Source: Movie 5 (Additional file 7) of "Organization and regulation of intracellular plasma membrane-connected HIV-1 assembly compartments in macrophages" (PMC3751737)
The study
The authors examine the internal membrane compartments of human monocyte-derived macrophages on which HIV-1 particles assemble, using membrane dyes, fluorescent probes, live imaging and drugs that disturb actin.

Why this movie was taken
These compartments had mainly been described in fixed samples, so the authors filmed them in living cells. It shows an uninfected, untreated macrophage, grown in culture for about 14 days and imaged 24 hours after nucleofection with PH-GFP (green). This is the PH domain of phospholipase C delta fused to GFP; it binds the lipid PI(4,5)P2, found mainly on the inner face of the plasma membrane, and serves here as the live membrane label. Single panel, spinning disc confocal, 60x oil objective, one image every 10 s. The red clock (hours:minutes:seconds) runs from 0 to about 1 h. The X and Y arrows are each 24 µm. Whether frames are single sections or projections is not stated.

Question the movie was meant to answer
How do the PH-GFP-labelled membranes, inside the cell and at its surface, behave over about an hour, and how are they arranged relative to each other?

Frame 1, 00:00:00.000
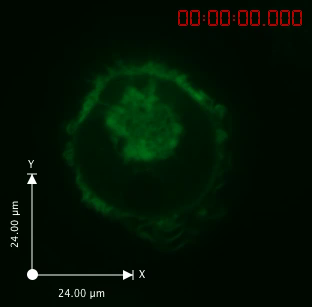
This human macrophage, uninfected and about two weeks in culture, keeps PI(4,5)P2 in two places: its ruffled surface and a large membrane mass deep inside. PH-GFP sits on the cytosolic face of membranes carrying this lipid, which normally anchors cortical actin, supports ruffling and endocytosis, and recruits HIV-1 Gag. Most endosomes and lysosomes carry little of it, so an internal PI(4,5)P2-rich compartment suggests plasma membrane folded inward rather than conventional endosomes. In infected macrophages, such compartments hold assembling virus; tubules 150–200 nm wide occasionally join them to the surface (PMC2743285), and about a third admit a dye from outside (PMC3726685). Here one exists without any virus.

At the start, the surface membrane forms a rim about 38 µm across, frayed into short folds and projections, with layered, curved ruffles along one edge. The internal mass, roughly 18 µm wide, lies off-centre and has a lobed outline and a sponge-like interior, as expected of densely packed, interconnected membrane. The cytoplasm between is dim, so most detectable probe is membrane-bound. Two strands cross the gap of a few micrometres, a thicker one to the nearest rim and a finer one from a side lobe to the rim beside it. Both are possible connections, though a single image cannot show that they are continuous or open. The hour ahead tests whether the mass is static or remodels, and how it relates to the surface.

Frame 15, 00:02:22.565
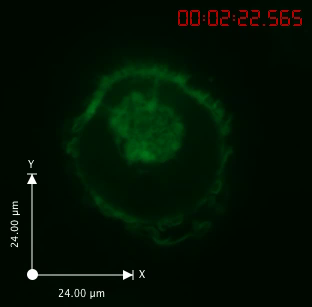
The macrophage is remodelling its surface within tens of seconds, while the internal PI(4,5)P2-rich mass keeps its overall form. At the most active edge, the layered ruffles have reorganised into a looping fold around an unlabelled space several micrometres wide, and smaller folds curl along the neighbouring rim. Actin polymerisation probably drives this, as in other ruffling macrophages. Such a fold could become a macropinocytic cup, but no closure or inward-moving vesicle is visible.

The mass holds its lobes and size, with only subtle changes in its spongy texture and a shift of about 1 µm, partly shared with the rim. It is therefore not rapidly dispersing into vesicles. The strand to the nearest rim persists and stands out as a thinner line as the mass draws slightly away from the surface. The finer strand from the side lobe also stays in place in image after image. That favours lasting physical links over chance alignments. Whether either contains an open channel remains unresolved.

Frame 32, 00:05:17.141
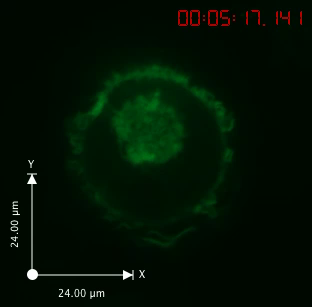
The macrophage keeps remodelling its surface while the internal PI(4,5)P2-rich mass changes far more slowly. The looping fold flattens and reforms within about 30 s at a time, ending as two thin, nearly parallel sheets just outside the cell body, with no sealed vesicle seen moving inward. One flank, a fairly smooth rim before, frays into a broad band of curled folds, probably as cortical actin pushes out new ruffles there. The adjoining rim becomes faint and diffuse, which could reflect membrane tilting out of focus rather than lipid loss.

The mass keeps its position, its spongy texture and the PH-GFP-rich patch at its inner margin, but one lobe facing the surface has flattened, so the outline is rounder. The thicker strand to the nearest rim shortens to a stub on the mass after about 4 min. It may have retracted, broken or left the focal plane, so its earlier look of a lasting link is weakened. The finer strand from the side lobe, however, still reaches the rim at the end. The mass therefore changes one apparent surface contact while keeping another, although neither is shown to be an open channel.

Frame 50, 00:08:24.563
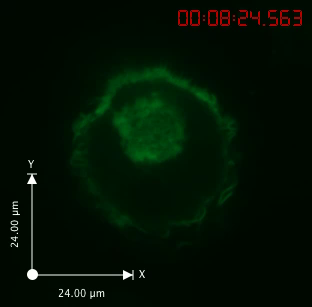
The macrophage shifts its ruffling along the surface while the internal PI(4,5)P2-rich mass reworks only its edges. The two parallel sheets outside the cell body break up within about a minute. On the neighbouring flank, a long thin fold arches out over about 90 s, collapses into crumpled membrane by about 7:24, and is followed by a narrow double fold. This is probably local actin assembly giving way to disassembly, with membrane returning to the surface. Still no sealed vesicle travels inward, so there is no sign that these ruffles feed the mass.

The mass stays in place at nearly constant size. Its stub narrows to a knob, then to a faint dot barely separated from the main body, without approaching the rim; a tubule may be retracting, pinching off or leaving the focal plane. The finer strand from the side lobe does the opposite: it still bridges a gap of a few micrometres to the rim and stands out more clearly by the end. Having held its place for over 8 min, it is unlikely to be a chance overlap and is probably a tubule or thin fold tethering the mass to the surface. PH-GFP now looks stronger along that side lobe than in the centre, suggesting slow rearrangement of membrane within a cohesive compartment.

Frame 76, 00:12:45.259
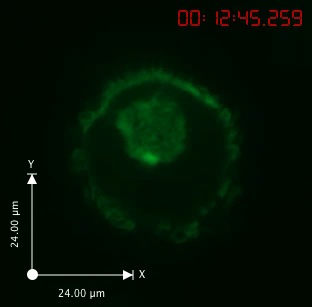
The macrophage is concentrating PI(4,5)P2-rich membrane at one spot on its internal mass. The PH-GFP patch on the margin facing the cell interior brightens steadily from 9–10 min and condenses from a broad band into a compact focus a few micrometres wide, now the strongest signal in the cell. The rest of the mass keeps its size and spongy texture, so this is local: probably membrane folding or packing more tightly, though local PI(4,5)P2 synthesis or a dense region drifting into focus could look the same. No vesicle is seen arriving there. In the side lobe, a small PH-GFP-poor gap opens between 9 and 10 min and persists, perhaps a lumen or a pocket of cytoplasm.

At the surface, the long thin sheets give way to small curled and ring-like folds. Opposite the mass, a hook at about 12:04 becomes a near-complete ring, roughly 3 µm across, by 12:45. This could be a macropinocytic cup closing or a curled ruffle in cross-section; it remains at the rim. The fine strand from the side lobe bridges to the rim until about 11–12 min, then fades into the cytoplasm. With the faint dot by the mass also gone, no clear link to the surface remains in view by the end.

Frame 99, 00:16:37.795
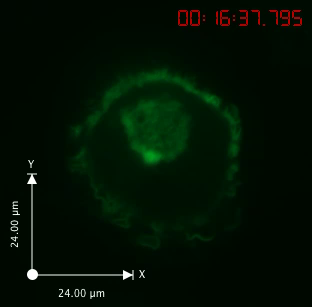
The macrophage's internal PI(4,5)P2-rich mass is rearranging locally while holding together. The intense focus on its inner margin turns from an elongated patch into a rounded knob about 4 µm across that bulges slightly into the cytoplasm, and stays attached. Its persistence for several minutes makes a passing vesicle unlikely; tightly packed folds are more probable, though a dense region moving into focus remains possible. The small PH-GFP-poor gap in the side lobe persists throughout and is rounder and more distinct by the end, about 1–2 µm wide. It may be a lumen between membranes, or a pocket of cytoplasm. The lobe itself draws in slightly, after losing its strand to the rim.

At the surface, the ring opposite the mass narrows over about 10 s, fades by 13:04 and is replaced by a curved sheet by 13:24, then a wavy fold. The ring is not seen to open or to travel inward. It was most likely a curled ruffle collapsing back into the surface, but a small macropinosome that sealed and quickly lost its PI(4,5)P2 cannot be excluded, because in other macrophages this lipid rises only transiently as ruffles close (PMC4310286). Later folds there fork and extend outward, while one flank gathers a thicker PH-GFP-labelled rim. No vesicle or clear strand links the surface to the mass.

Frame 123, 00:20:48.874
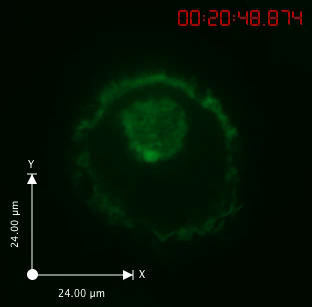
The macrophage is loosening the dense spot on its internal mass, and the gap in the side lobe begins to fill in, while the mass as a whole holds its place and nearly its size. The PH-GFP focus on the inner margin stays attached but drops by about a fifth between 18 and 19 min and then holds. The rest of the mass does not dim to match, so bleaching alone is unlikely; tightly packed folds are probably spreading out, or the densest part is leaving focus. The PH-GFP-poor gap in the side lobe stays clear until about 20 min, then becomes shallower and is faint by 20:48. After some eleven minutes in view, a lumen or cytoplasmic pocket is either closing or shifting out of the plane, so the spongy interior is slowly mobile.

Opposite the mass, surface folds form a ring at 18:01, open into protruding sheets, collapse by 20:04, and extend a thin sheet again by 20:48. The thickened flank thins into patches. This again looks like actin-driven ruffling, with no visible vesicle delivery to the mass.

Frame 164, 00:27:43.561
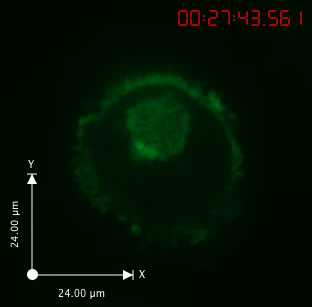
The macrophage is spreading the dense PI(4,5)P2-rich spot along the margin of its internal mass. The rounded knob flattens from about 22 min and by 24:11 is an oblique band roughly 6 µm long, which then persists while shifting slightly toward the neighbouring side lobe. As the knob fades the band lengthens beside it, which favours folded membrane sliding or unpacking within the mass over the dense part simply leaving focus, though a tilt of the mass could look similar. The mass stays cohesive, but the side lobe draws in and the outline becomes slightly narrower and more angular.

Opposite the mass, surface folds turn over every minute or so: a ring and a separate thin sheet at 21:58, branching folds by 24:11, then a cup-like arc at 25:21 that flattens by 26:33. A shorter fold and scattered patches are left at the end. Meanwhile the flank on the side-lobe side thickens from about 25 min into a broad, crumpled PH-GFP-labelled band, so ruffling is changing place along the surface rather than stopping. No ring or cup is seen travelling inward.

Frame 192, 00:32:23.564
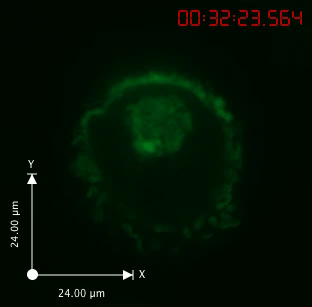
The macrophage is gathering PI(4,5)P2-rich membrane back into a compact spot on its internal mass. The oblique PH-GFP band holds until about 29:13, then shortens into a focus about 4 µm long by 30:03–31 min that persists to the end. The knob, band and focus therefore look like reversible states of the same dense membrane, probably folds sliding together and apart, although a tilting mass could mimic this. A small PH-GFP-poor gap is visible again in the side lobe, where the earlier one had faded, so that pocket probably moved through the focal plane or reopened instead of closing for good. A small bulge becomes distinct on the mass's opposite side margin from about 30:03, set off by a shallow notch, but stays attached. The mass ends slightly more compact, with no fragment leaving it.

Ruffling continues opposite the mass. A small ring at 29:13 and a neighbouring loop at 30:03 give way within about a minute to compact patches. The adjoining flank changes from a thin rim to a broad band of curled folds, probably through renewed actin assembly. No ring visibly moves inward to the mass.

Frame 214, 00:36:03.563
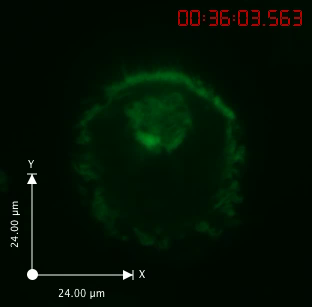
The macrophage keeps its internal PI(4,5)P2-rich mass intact, with the dense spot on its inner margin staying compact. The PH-GFP focus keeps much the same size and strength from one image to the next for over three minutes. Only in the last image, at 36:03, does it look like a brighter oblique band. The whole mass and the surrounding folds change appearance in that same 10 s step, so this is more likely a brief jump in focal depth than folds sliding apart, and it does not by itself show the membrane switching state. It does show that the dense membrane looks band-like at a slightly different depth. Beside the spot, a notch deepens and the adjoining margin stands out as a curved edge from about 34:53, making the mass look more lobed. This change is gradual, so it is probably real remodelling or a slow tilt. Nothing detaches; the earlier side bulge persists, then becomes less distinct.

The surface nearest the mass smooths from a beaded rim into a thin, continuous and somewhat brighter line, while both flanks keep forming curled folds and brief loops, presumably through actin turnover. Opposite the mass, scattered folds merge into a few patches. No membrane is seen passing between surface and mass.

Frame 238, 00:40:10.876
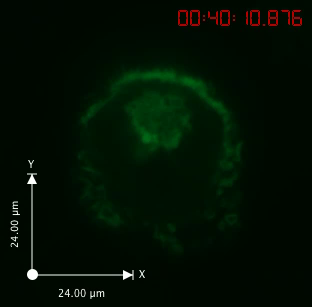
The macrophage is slowly weakening the dense PI(4,5)P2-rich spot on its internal mass and showing new membrane beside it, while the mass stays whole. The band-like look at 36:03 is gone in the next image, about 10 s later, when the PH-GFP focus is again as compact as before. That instant reversal fits a passing focal jump, not a spread and regathering of folds. The focus then dims by roughly 15% over the next four minutes while staying 2–3 µm wide. From about 37–38 min, a faint haze spreads from it into the adjacent cytoplasm and persists. With no discrete vesicles in the haze, it is more likely part of the dense membrane lying above or below the focal plane than released material. That strengthens the possibility that tilt or depth changes contribute to the apparent reshaping of the spot. The mass now tapers toward this margin, where a small notch separates the focus from a neighbouring lobe.

The surface nearest the mass remains a continuous rim. On one flank, crumpled ruffles become small loops 1–3 µm across; opposite the mass, compact patches last a minute or two before forked folds replace them, probably through actin turnover. No loop is seen moving inward.

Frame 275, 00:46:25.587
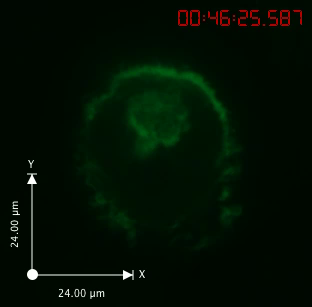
The macrophage is redistributing membrane along the inner margin of its internal mass, which stays cohesive. The compact PH-GFP focus persists until about 42:13, then spreads into a curved band along one side of the mass. Meanwhile the haze beside it strengthens gradually into an attached lobe about 4–5 µm across, separated from its neighbour by the notch. This supports the haze being part of the compartment rather than released material. The lobe is probably folded membrane sliding outward or rising into the focal plane. As it appears, the margins stand out more against a dimmer centre, so a slow tilt of the mass remains plausible.

At the surface nearest the mass, the smooth rim extends further along one flank, replacing its beaded edge by the end. Below it, folds still loop and collapse, presumably through actin turnover. Opposite the mass, a cup-like fold about 3 µm wide appears by 42:13 but is nearly gone by 44:25, with no vesicle seen moving inward. No link between surface and mass is visible.

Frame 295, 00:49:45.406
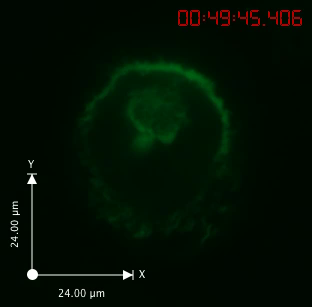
The macrophage is setting one lobe of its internal mass apart while the compartment stays in one piece. The lobe that grew out of the haze begins as a broad extension of the PH-GFP-rich margin. By 49:45 it is a rounder body about 5 µm across, joined to the mass at a narrower waist. The dense band along that margin gradually thins to a fine curved line, and the neighbouring lobe becomes more wedge-shaped. Membrane may be shifting from the margin into the lobe, but the lobe's soft outline suggests much of it lies out of focus, so a slow tilt could contribute. Narrowing could precede fission, though no gap opens.

At the surface, the smooth rim nearest the mass extends down both flanks. Curled folds on one flank fade from about 47:35, while forked folds reappear opposite the mass by 49:16, so ruffling is again changing place, presumably through local actin turnover. No vesicle passes between surface and mass. Toward the end, a very faint streak crosses the gap from the mass's surface-facing corner to the rim. It is much weaker than the strands of the first minutes, and could be a thin link or blurred membrane from another depth.

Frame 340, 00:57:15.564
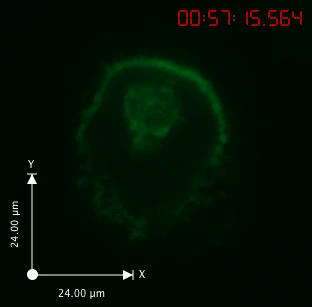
The macrophage draws the protruding lobe back into its internal mass, so the narrowing waist was not the start of fission. By 51:06 a broader PH-GFP-labelled bridge joins the lobe to the mass. From about 53 min the lobe loses its rounded form, ending as a thinner, spongy strip with a faint haze beside it. The mass becomes more angular and its internal meshwork sharper, and from about 53 min its visible area falls by more than a tenth. Folds are probably being repacked within one connected compartment, but lobe, meshwork and size change together, so tilt or a focus shift could contribute.

The surface nearest the mass puts out short, fine spikes from 51:06, probably actin-supported filopodia or small ruffle edges, which are fewer by the end. One flank dips inward by about 53 min and straightens by 56:05. Opposite the mass, a ring about 3 µm across at 51:06 is gone by 52:15, while a nearby loop becomes a clump of folds that lasts about five minutes. No ring visibly travels inward. The faint streak from the mass's surface-facing corner reaches the rim at about 50–51 min and then blurs, so a narrow link there is possible but unproven.

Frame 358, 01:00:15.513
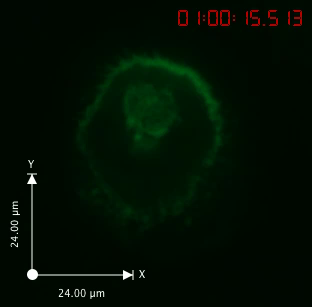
The macrophage ends the hour with its internal PI(4,5)P2-rich mass in one piece, but smaller and dimmer. In these last three minutes the mass loses a little of its visible area and almost a fifth of its total PH-GFP signal. Within the spongy strip left by the withdrawn lobe, PH-GFP condenses by 58:45 into a dot about 1 µm wide, which stays beside the mass amid persistent haze. This is probably a tight fold or a tubule seen end-on, though a small vesicle cannot be excluded. A notch on the surface-facing margin also becomes clearer, dividing that side into two lobes.

The whole cell profile narrows by about 2 µm as ruffles fade on the flanks and opposite the mass, leaving a thin, patchy rim there, while fine spikes roughen the previously smooth rim. The cell may be rounding up as actin ruffles disassemble, or the plane may now cut it at a different height; either would also shrink the mass in view.

Over the hour, surface folds turned over within a minute or two, while the mass remodelled over minutes without dispersing. Two strands bridged mass and surface early, for about 4 and 12 min. No vesicle was seen passing between them, but narrow or out-of-plane connections could have gone undetected.

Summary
This macrophage holds PI(4,5)P2-rich membrane in two domains with different tempos: a ruffling surface and an off-centre, sponge-like internal mass. PH-GFP labels both, while the cytoplasm between stays dim. Surface folds form, loop and collapse within a minute or two, presumably through actin turnover. A near-complete ring at 12:45 narrowed and was gone by about 13:04, most likely a collapsing ruffle.

The mass stays in one piece and remodels mainly at its margin. A dense focus forms by 12:45, becomes a knob by 16:37, spreads into a band by 24:11, recompacts by about 30–31 min, and spreads along the margin again after about 43 min. A band-like look at 36:03 lasts a single image and is probably a focal jump. A lobe emerges by 46:25, narrows at its base by 49:45, then is drawn back by 57:15 without fission. Two strands cross to the surface at the start: one is lost after about 4 min, the other, from a side lobe, persists until about 12 min. Across the hour the mass's visible area falls by over a third, from about 255 to 160 µm².

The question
The movie answers this partly. It clearly shows that the labelled internal membrane is a persistent, cohesive compartment lying within the surface rim, on the same side of the cell throughout (00:00, 12:45, 27:43, 46:25, 01:00:15). It reshapes over minutes, whereas surface membrane changes in tens of seconds to minutes. No vesicle is seen passing between them. A sealed vesicle that lost PI(4,5)P2 would be invisible, however; in other macrophages this lipid appears only transiently as macropinosomes form (PMC4310286).

Whether the two are continuous remains open. The two early strands held their places in image after image, and the side-lobe strand for about 12 min, which supports physical links but does not show open channels. A much fainter streak near 50 min is ambiguous. In infected macrophages, connecting tubules are only 150–200 nm wide (PMC2743285) and access to the outside can be transient (PMC3726685), so links could easily be missed or come and go. Tilt could mimic some remodelling. This is also one cell, without an actin or surface-access marker.

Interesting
1. The mass shrinks in view and its total signal falls by about two-thirds, while the rim nearest it ends as strong as it began and is stronger between about 34 and 48 min. Uniform bleaching would not change that balance. In another PH-GFP macrophage of this study, filmed for 27 min, the internal membrane neither shrinks nor dims. The mass may lose PI(4,5)P2, transfer membrane to the surface, or leave focus. The cell profile also narrows by about 4 µm after 46 min, so a rounding cell or changing plane could explain the late part, but much of the decline comes earlier. Confidence in the change is fairly high, in the cause low. Test with volumetric imaging and a second, lipid-independent membrane marker.

2. A dense domain on the inner margin condenses, spreads and recondenses over tens of minutes. It could be folds packing reversibly, perhaps under actin control. Confidence is low to moderate, since the one-image switch at 36:03 suggests that a small depth change can make the focus look like a band. Test with fast 3D imaging plus an actin probe, actin inhibitors, and correlative electron microscopy.

3. The surface becomes polarised: the rim nearest the mass smooths between about 36 and 50 min, then bears fine spikes, while the opposite side keeps ruffling until late. The mass might influence the nearby cortex, or both might follow cell polarity. Confidence in any link is low. Test by mapping ruffling against mass position in many cells, with active Rac and cortical actin reporters.

